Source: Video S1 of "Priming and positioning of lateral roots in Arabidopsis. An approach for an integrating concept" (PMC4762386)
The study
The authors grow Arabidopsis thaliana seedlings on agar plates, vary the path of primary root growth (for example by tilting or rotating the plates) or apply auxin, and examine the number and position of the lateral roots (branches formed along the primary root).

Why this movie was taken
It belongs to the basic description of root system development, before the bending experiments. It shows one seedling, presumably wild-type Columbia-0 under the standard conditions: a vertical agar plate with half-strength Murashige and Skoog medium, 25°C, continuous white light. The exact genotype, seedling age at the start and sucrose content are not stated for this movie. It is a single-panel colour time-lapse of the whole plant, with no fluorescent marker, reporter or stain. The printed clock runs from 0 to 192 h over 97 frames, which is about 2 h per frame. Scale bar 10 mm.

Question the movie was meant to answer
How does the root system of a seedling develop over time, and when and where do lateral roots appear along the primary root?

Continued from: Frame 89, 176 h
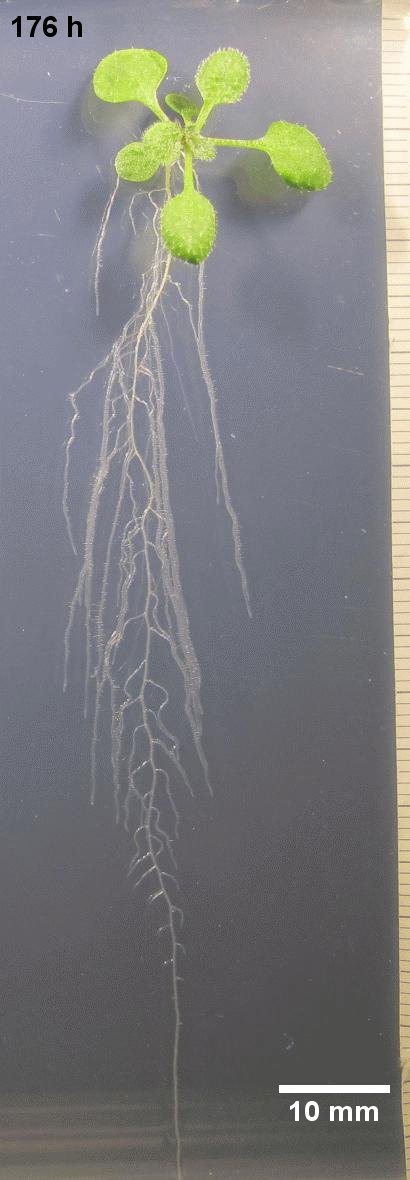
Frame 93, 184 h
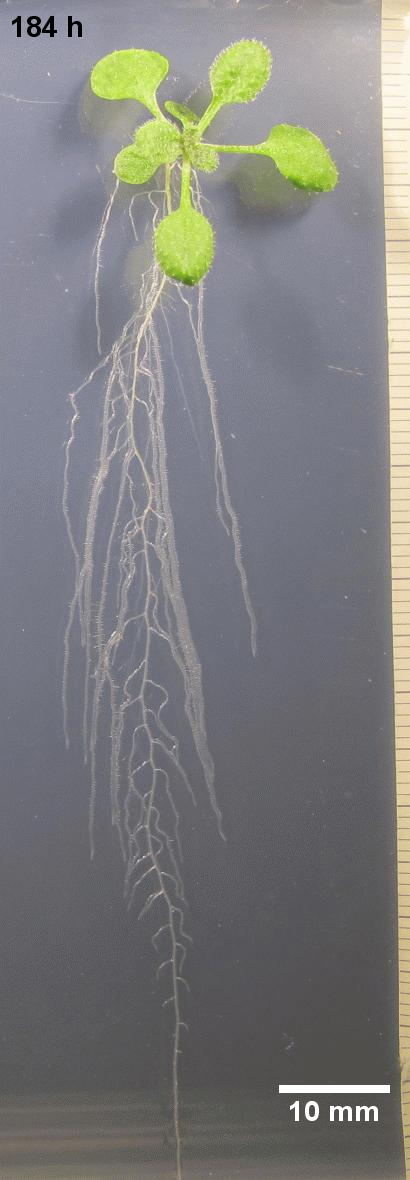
The seedling keeps carrying emergence down the primary root while most older laterals grow steadily. Side outgrowths have lengthened at and below the once-bare sharp bend, and the lowest clear one now lies roughly 2.5 to 3 mm beyond the 176 h front. The tip laid that tissue down around 134 h, so the lag is about two days, consistent with a fairly fixed primordium schedule.

The longest laterals advance about 0.5 to 0.6 mm/h, and the root behind the lower cotyledon about 0.4. The thin, arched second-order branch, which leaves an early lateral near its base, gains only about 0.6 mm in 8 h, half its pace over the previous few hours. Its meristem is probably small or weakly supplied, or contact is hindering it.

The lower leaf's tip moves out another 2 mm but stops by about 182 h, which could mark a limit of its tilt or a pause in a rhythm; its blade also broadens slightly. An upper trichome-bearing leaf keeps extending and swinging outward, so the leaves still move out of step.

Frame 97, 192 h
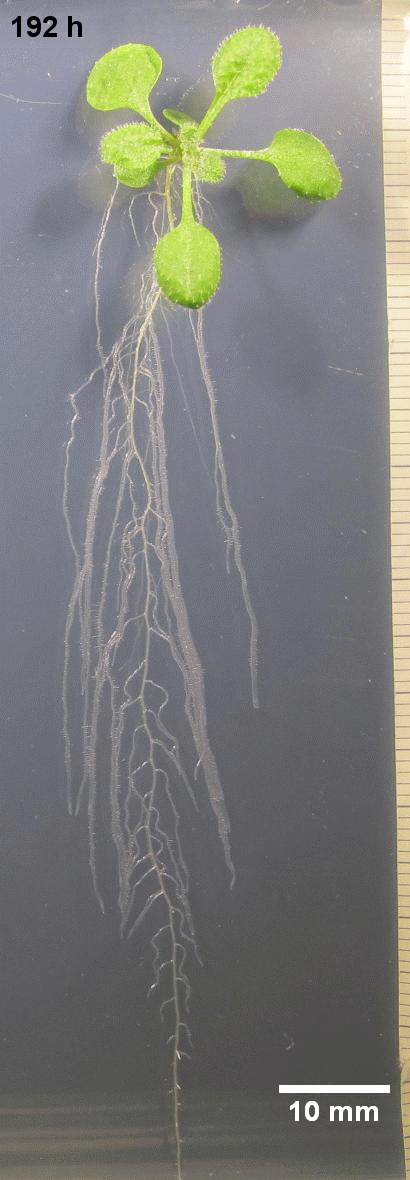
The seedling ends the movie still running the same two programmes: emergence moves down the primary root while older laterals elongate. Small projections appear from roughly 3 mm to as much as 8 mm beyond the 184 h front, the lowest still faint. The tip laid that tissue down between about 137 and 144 h, so the lag is again about two days, and the outgrowths just above lengthen. The leading laterals hold 0.55 to 0.6 mm/h, whereas the thin arched second-order branch gains only about 0.5 mm, which suggests a persistently weak meristem or hindered tip.

The lower leaf's tip stays put until 188 h, then moves outward about 2 mm by 192 h, so its stop was a pause. Its blade widens steadily by about 0.8 mm, which suggests genuine expansion alongside renewed petiole movement or growth. A young trichome-bearing leaf shifts about 3 mm outward with increasing speed across the lower cotyledon, probably as its petiole elongates and bends. The expanding canopy probably helps to sustain the branching roots.

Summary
The seedling builds its root system from the primary tip, which adds new tissue and steers by gravity and probably surface contact, and from older tissue behind it, which releases laterals. Other work traces these to primed pericycle cells (PMC8227676), hidden here. The primary root starts near 12 mm and unbranched at 0 h. Its growth speeds up from about 0.3 to 0.7 mm/h before its tip leaves view around 150 h. Four projections open on the oldest root between about 42 and 48 h, and all are confirmed as roots by 72 h. Emergence then moves toward the tip, reaching tissue roughly 80 to 90 mm farther down by 192 h. Meanwhile older laterals bend downward, grow root hairs and speed up, the leaders from about 0.2 to 0.6 mm/h, probably as their meristems enlarge, and by about 128 h one early lateral has a branch of its own. The shoot shows its first true leaves by about 20 h and ends as a rosette of trichome-bearing leaves, probably supplying the sugar that lets tip growth and branching continue together.

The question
The movie answers it clearly for emergence and only partly for positioning. Laterals first appear about 42 to 48 h into recording, in the oldest root, and then mainly from shoot toward tip, with exceptions near the hypocotyl that may be adventitious. Tissue takes about two to two and a half days to show a branch, leaving roughly 30 to 36 mm bare behind the tip while it is visible. The 0, 96, 156 and 192 h frames show this progression. In the younger half of the root the laterals alternate sides almost without exception, about 1.5 mm apart. Where the root is clearly curved, most sit on the outer side (about 17 of 20 sites judged), as curvature studies would predict (PMC4762393). Where it is nearly straight, side and curvature show no clear relation, so visible curvature is not required. One unlabelled seedling cannot reveal priming, initiation or arrested primordia.

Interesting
First, the lag between tissue formation and emergence changes little, from nearly 60 h at the earliest measurable site to about 45 to 50 h later, while tip speed nearly doubles. This suggests a developmental timer, perhaps running slightly faster as the seedling grows. Confidence is moderate, because faint bumps and 2 h sampling blur emergence. DR5 and primordium reporters could time each stage while temperature or sugar alters root growth.

Second, branches differ in vigour and steering. One lateral held about 45° until 136 h, then hooked downward by 138 h without losing growth, whereas the thin second-order branch grew slowly and gained only about 0.5 mm in the last 8 h. The behaviour is clear; the cause is not. Meristem and auxin reporters, starch staining and obstacle-free gel could separate meristem state, gravity response and contact.

Third, leaves move out of step under continuous light. The largest leaf is raised near 114 and 136 h, and the lower leaf interrupts its outward movement from about 154 to 164 h and again from 182 to 188 h. Tilt is likely, and intervals near a day hint at circadian control, but two repeats cannot establish it. Side-view imaging of entrained wild type and clock mutants would test it.

